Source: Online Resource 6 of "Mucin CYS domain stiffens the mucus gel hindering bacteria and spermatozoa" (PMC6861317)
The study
The authors enrich mucus with rCYSx12, a recombinant secreted protein made of 12 consecutive copies of the CYS domain, a hydrophobic domain found in gel-forming mucins. They use mucus from cultured HT29-MTX cells and from mouse colon, and test its physical properties with beads, bacteria and spermatozoa.

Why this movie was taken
It is the spermatozoa test in colonic mucus. Mature sperm from the cauda epididymis of wild-type mice were made fluorescent with acriflavine (shown green to cyan) and filmed in mucus scraped from mouse colons. Left: mucus from a wild-type mouse. Right: mucus from a transgenic mouse that secretes rCYSx12 into its gut. The panel labels refer to the mucus donor; sperm in both panels come from wild-type mice. Spinning disk microscope, x20, 37 °C. The printed clock runs from 0.00 to 27.59 s over 18 frames, about 1.6 s apart. No scale bar is shown.

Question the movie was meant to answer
How do spermatozoa move in colonic mucus with and without rCYSx12, in speed and in straightness of path?

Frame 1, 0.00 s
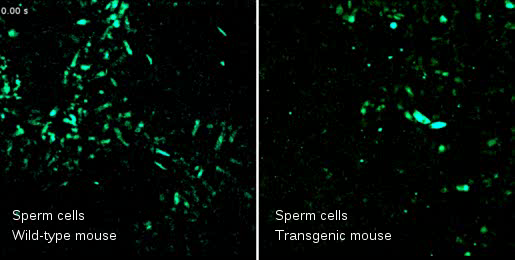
Mouse sperm from the cauda epididymis are suspended in scraped colonic mucus, a hydrated gel built mainly of the mucin Muc2. Each sperm swims by dynein-driven, ATP-fuelled bending of its flagellum, so its progress depends on how the surrounding gel yields to the beat and lets the head through. CYS domains of gel-forming mucins are thought to make weak, reversible hydrophobic contacts. Twelve linked copies could therefore bridge mucin chains, tightening the mesh or stiffening the gel. The experiment asks whether that slows sperm or bends their paths; since all the sperm are wild-type, the mucus is the intended variable.

At the start, the wild-type mucus holds many sperm, crowded into bands around nearly empty areas, and neighbours in places lie roughly parallel, perhaps guided by strands or channels in the gel. Acriflavine binds nucleic acids, so the bright rods are probably mainly sperm heads; thin tails are not resolved, and some elongation could be movement during the exposure. The rCYSx12 mucus contains fewer clear rods, two large bright bodies lying end to end, and many rounder or dimmer objects, which may be sperm seen end-on or out of focus, or shed cells and debris. This density difference may reflect loading or field choice, and one frame cannot show motility.

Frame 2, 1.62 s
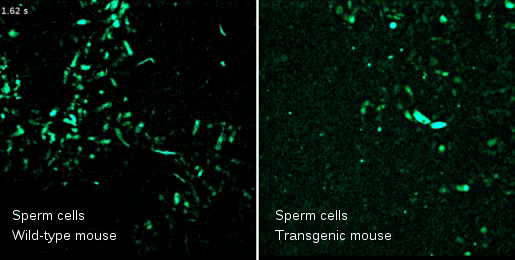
In the wild-type mucus, the sperm already differ: one probably swims forward while others only bend on the spot. In the lower band, two short rods lay side by side. One lengthens into a longer streak with little shift. The other is gone, and a thin rod of similar slant lies about one and a half rod lengths ahead along the line it pointed, as expected if a sperm drove itself head-first through the gel. At the edge of the crowd, one short, near-vertical rod has become a long, hooked curve lying more crosswise, and another isolated cell has bent where it was. The curves are probably flagella bending under dynein, so part of the tail, perhaps the midpiece, is sometimes visible, contrary to my first note. Mouse sperm in activating medium beat at about 9 Hz (PMC4354980), so a dozen or more strokes may fit between frames and these are snapshots. Most neighbours stay fixed.

In the rCYSx12 mucus, the large bodies and most points keep their places and shapes; the brighter haze is a change in background signal. These objects may be held by the gel, immotile or not sperm, so a mucus effect cannot yet be inferred.

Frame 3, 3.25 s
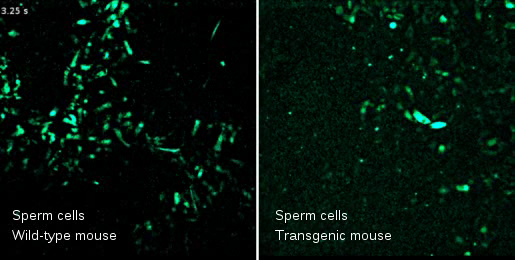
In the wild-type mucus, one sperm probably keeps travelling while the other active cells beat near one spot, so the gel does not restrain them equally. The thin cell of the lower band has moved on by about another rod length and a half, and its streak now stands steeper, turned roughly into its new direction. That alignment between body and path supports one swimmer on a gently curving course, although frames this far apart cannot prove identity. The hooked cell at the crowd's edge is now a short, nearly straight rod in almost the same place, so it has reached another phase of the stroke or tilted partly out of focus. The isolated cell nearby has gone from a short bend to a longer, thinner streak slanting the other way, its centre shifted by less than half its length. The long cell in the lower band has moved by only a fraction of its length and curves up at one end. Most neighbours are still, probably trapped or immotile.

In the rCYSx12 mucus, the two large bodies and nearly all bright points hold position; one small point near them shifts by less than its own width. That is too little to call swimming, so speed and straightness cannot be compared yet.

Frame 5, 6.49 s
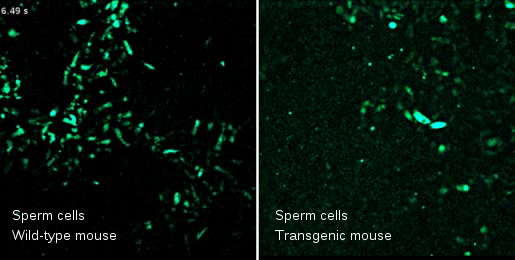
In the wild-type mucus, the thin sperm of the lower band makes a long advance and then stalls and turns, while the other active cells still spend their strokes mainly on bending and rotating. It first moves nearly two rod lengths, standing upright along its course, then hardly shifts while its axis swings by about 45 degrees. If it is one cell, its run since the start was nearly straight, with net travel about 0.94 of the path between frames, at roughly one rod length per second. Taking the short rods as heads of about 8 µm, or the longest streaks as head plus midpiece of nearly 30 µm (sizes from PMC4277342), that is some 10 to 20 µm per second. Free mouse sperm progress at about 60 µm per second (PMC4354980), so the gel probably slows it.

The cell at the crowd's edge edges outward, partly slips back and ends tilted toward the clearing, less than a body length from its start. The long cell in the lower band straightens as it shifts forward, then shortens and retreats, perhaps recoil of an elastic mesh or only stroke phase. The isolated cell shortens, fades and shifts back toward the crowd, probably leaving the focal plane.

In the rCYSx12 mucus, one small point and a few fainter ones creep the same way while the large bodies stay put, which suggests passive drift.

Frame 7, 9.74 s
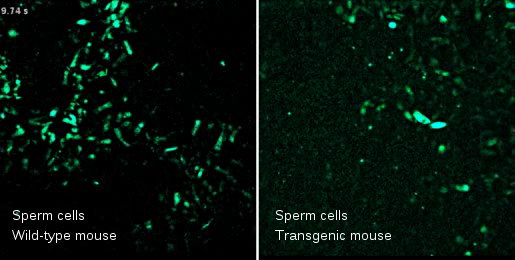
In the wild-type mucus, the thin sperm far below still covers ground but no longer keeps going forward, while the other active cells mainly reorient. It advances about one and a half rod lengths along its new axis, then lies almost a rod length back along much the same line. Recoil of a stretched gel or a turn out of view could do this, and a different cell entering focus cannot be excluded. The cell at the crowd's edge swings through about 75 degrees and briefly appears as a streak nearly twice as long, then ends as a short rod with a faint thread trailing toward the crowd. The thread is probably part of its tail, which would make the bright rod the head, pointing outward. Its centre creeps only part of a rod length into the clearing. The long cell in the lower band tilts and lengthens, then shortens again in nearly the same place. The isolated cell fades to a thin trace and vanishes, most likely out of focus. Surrounding sperm stay fixed, so these movements are self-driven, not bulk flow of the mucus. The gel probably restrains the pivoting cells, though a tail stuck to mucins or a neighbour would also make them pivot.

In the rCYSx12 mucus, the small point barely creeps and nothing clearly swims; low motility remains as plausible as trapping.

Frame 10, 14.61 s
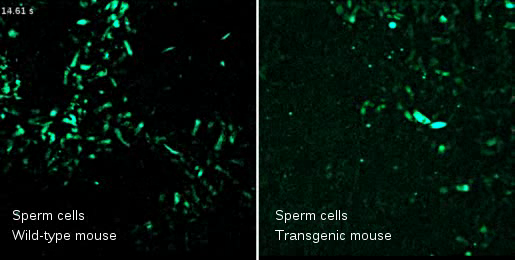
In the wild-type mucus, the cell at the crowd's edge changes from pivoting to travelling. It moves at each step, first along the crowd and then curving deeper into the clearing, and ends about two rod lengths away without recoiling. Its rod swings as it goes, so the beat still turns the cell while driving it. It may have freed a stuck tail or reached looser gel. Its net pace, about 0.4 rod lengths per second and probably several micrometres per second, is about a third of the thin sperm's early run and far below free swimming.

The long cell in the lower band keeps pivoting in place and ends bent, so restraint varies between neighbours. Where the isolated cell had faded, a compact bright spot appears, blurs, and is followed by a slender streak more than a rod length farther out. This is plausibly the same sperm seen end-on and then tilting back into the focal plane as it moves outward, although the gaps leave its identity open. The thin sperm far below shifts back a little farther and then disappears, probably out of focus.

In the rCYSx12 mucus, the small point slows nearly to a stop and nothing clearly swims, so the comparison remains open.

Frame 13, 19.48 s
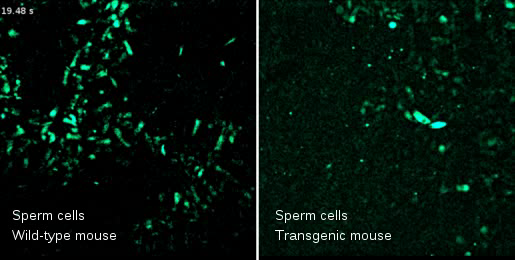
In the wild-type mucus, the escaping sperm advances in fits and starts, so its run has not become steady swimming. It dims and brightens again with little lateral progress, probably tilting or rolling through the focal plane, then in the last step shifts about one rod length deeper into the clearing and swings nearly upright. Intermittent progress with large turns fits a head that probes for openings in the gel, although a tail still snagged behind it would look similar.

The slender sperm farther out swings upright and back, shifting by less than its length at each step, so it too is mostly turning for now. The long cell in the lower band turns steeply and ends short and bent, slightly back toward the crowd. Within the crowd, which had been still, a compact bright spot appears beside fixed neighbours at the last step. It may be another sperm turning into focus, but one frame cannot show that it is beating. Neighbours and a nearby bright spot in the clearing stay fixed, again pointing to flagellar work rather than mucus flow.

In the rCYSx12 mucus, the bodies hold position and even the small creeping point has almost stopped, still with no identifiable swimmer.

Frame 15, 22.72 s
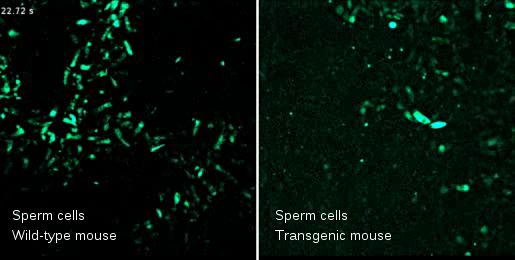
In the wild-type mucus, sperm keep alternating between short advances and pivots, and the escaping cell's path is clearly bent rather than straight. It first tilts with little travel, then shifts nearly a rod length in a new direction, more alongside the crowd than away from it. That fits a head deflected to a more yielding part of the mesh, though a partly stuck tail could also steer it. The slender sperm farther out edges outward by about a quarter of its length at each step and ends short and compact, so it is probably advancing as it tilts.

The long cell in the lower band swings from upright to crosswise, drawing back slightly; its thick end and tapering extension probably mark head and midpiece. Near the band's far end, a bright rod appears and then shifts by less than its length toward open gel, perhaps a sperm entering the focal plane. Inside the crowd, the new bright spot turns into a faint bent line and back into a spot in the same place, so at least one cell among the fixed neighbours probably beats without leaving.

In the rCYSx12 mucus, all bodies hold position and no swimmer is identifiable, so trapping still cannot be separated from immotility.

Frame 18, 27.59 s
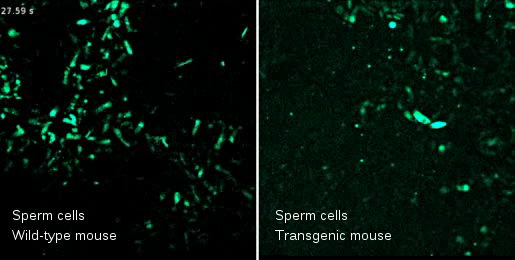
In the wild-type mucus, the active sperm are again spending their strokes on turning, and the escaping cell's run stalls. It passes from near upright to crosswise to slanted, drifts outward slightly and partly slips back, and looks longer, probably because head and midpiece now both lie in focus. The slender sperm farther out lengthens again, reaches the limit of the field and swings there, so any further travel would be lost. The long cell in the lower band swings through about a right angle around nearly the same place, supporting a tether or local trap. The rod near the band's far end moves outward, seems to turn back beyond its start, then disappears, probably out of focus. Inside the crowd, the beating cell shows a thin, bent line that changes angle each frame and ends as a sharp hook against a fixed neighbour, as expected of a flagellum working on a held cell.

In the rCYSx12 mucus, the small point that has crept along since early on becomes a short streak and then a spot at the streak's leading end, about two of its own widths farther on. The fainter point that crept with it shows no such spurt, so drift alone explains this poorly. It may be a slow sperm, a bacterium or debris jerked free. The large bodies stay fixed. One weak candidate cannot settle speed or straightness; that needs many tracked cells and a motility control.

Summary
Each sperm bends its flagellum with ATP-driven dynein, and colonic mucus, a Muc2 gel, determines whether those strokes yield travel or only turning. In wild-type mucus most cells stay put, while a few beat from 1.62 s. The fastest traveller is early: a thin cell in the lower band, if it is one cell, runs nearly straight for almost five rod lengths by 4.87 s, then turns, goes forward and back, and is lost after 11.36 s. The cell at the crowd's edge pivots until 9.74 s, advances about two rod lengths by 14.61 s, then moves in fits and starts, changes direction by 22.72 s and stalls by 27.59 s. The long cell in the lower band pivots throughout, and a cell inside the crowd changes shape in place from 19.48 s. Fixed surroundings show that flagella, not mucus flow, move the active cells. In rCYSx12 mucus the large bodies and most points hold position from 0.00 to 27.59 s; one small point creeps one way and spurts near the end, and a few fainter points creep with it. Added CYS contacts may tighten the mesh, but the movie does not show this mechanism.

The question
The movie answers partly for wild-type mucus and only weakly for the comparison. In wild-type mucus, a few sperm travel and differ widely: the thin cell covers about one rod length per second with net travel 0.94 of its path, between 0.00 and 4.87 s; the edge cell's fastest run is about a third of that, and over the whole movie its net travel is only about a third of its path; the long cell goes almost nowhere. All are probably slower than free mouse sperm, which progress at about 60 µm per second (PMC4354980), but without a scale bar this rests on assumed cell size. In rCYSx12 mucus no comparable rod moves at any time, though one as bright as the wild-type swimmers would stand out in its clearer areas. That fits slowing or trapping, but equally fewer, immotile or out-of-focus sperm. One weak candidate cannot show straightness there. Sampling every 1.6 s hides many beats, so many tracked cells and a motility control are needed.

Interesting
First, two sperm that start side by side and roughly parallel in the lower band part company: one probably runs off nearly straight, while the other pivots for the whole movie. The edge cell later switches from pivoting to travel, then stalls. Tethered tails or pockets of looser gel could explain both; free mouse sperm also attach and detach reversibly (PMC4354980). I am confident of the contrast in movement, less of the thin cell's identity between frames, and not of the cause. Fast imaging of labelled flagella, with beads reporting local stiffness, would separate these.

Second, wild-type sperm lie in crowded bands beside nearly empty areas, with some neighbours roughly parallel. Mucin strands may guide or hold them, though scraping or loading could produce the same pattern. The arrangement is clear, guidance is a guess; co-labelling Muc2 and comparing live with immotilised sperm would test it.

Third, in rCYSx12 mucus a small point near the large bodies can be followed through every frame from 0.00 to 27.59 s. It creeps away from them, nearly stops between about 13 and 23 s, then spurts as a streak at 25.97 s. Fainter points share the early creep, which suggests drift, but the one followed to the end lacks the spurt, which may be its own. It could be a slow sperm, a bacterium or debris. I am confident of the track, not of its nature; continuous tracking with a sperm-specific label, and repetition with flagellar beating blocked, would tell.

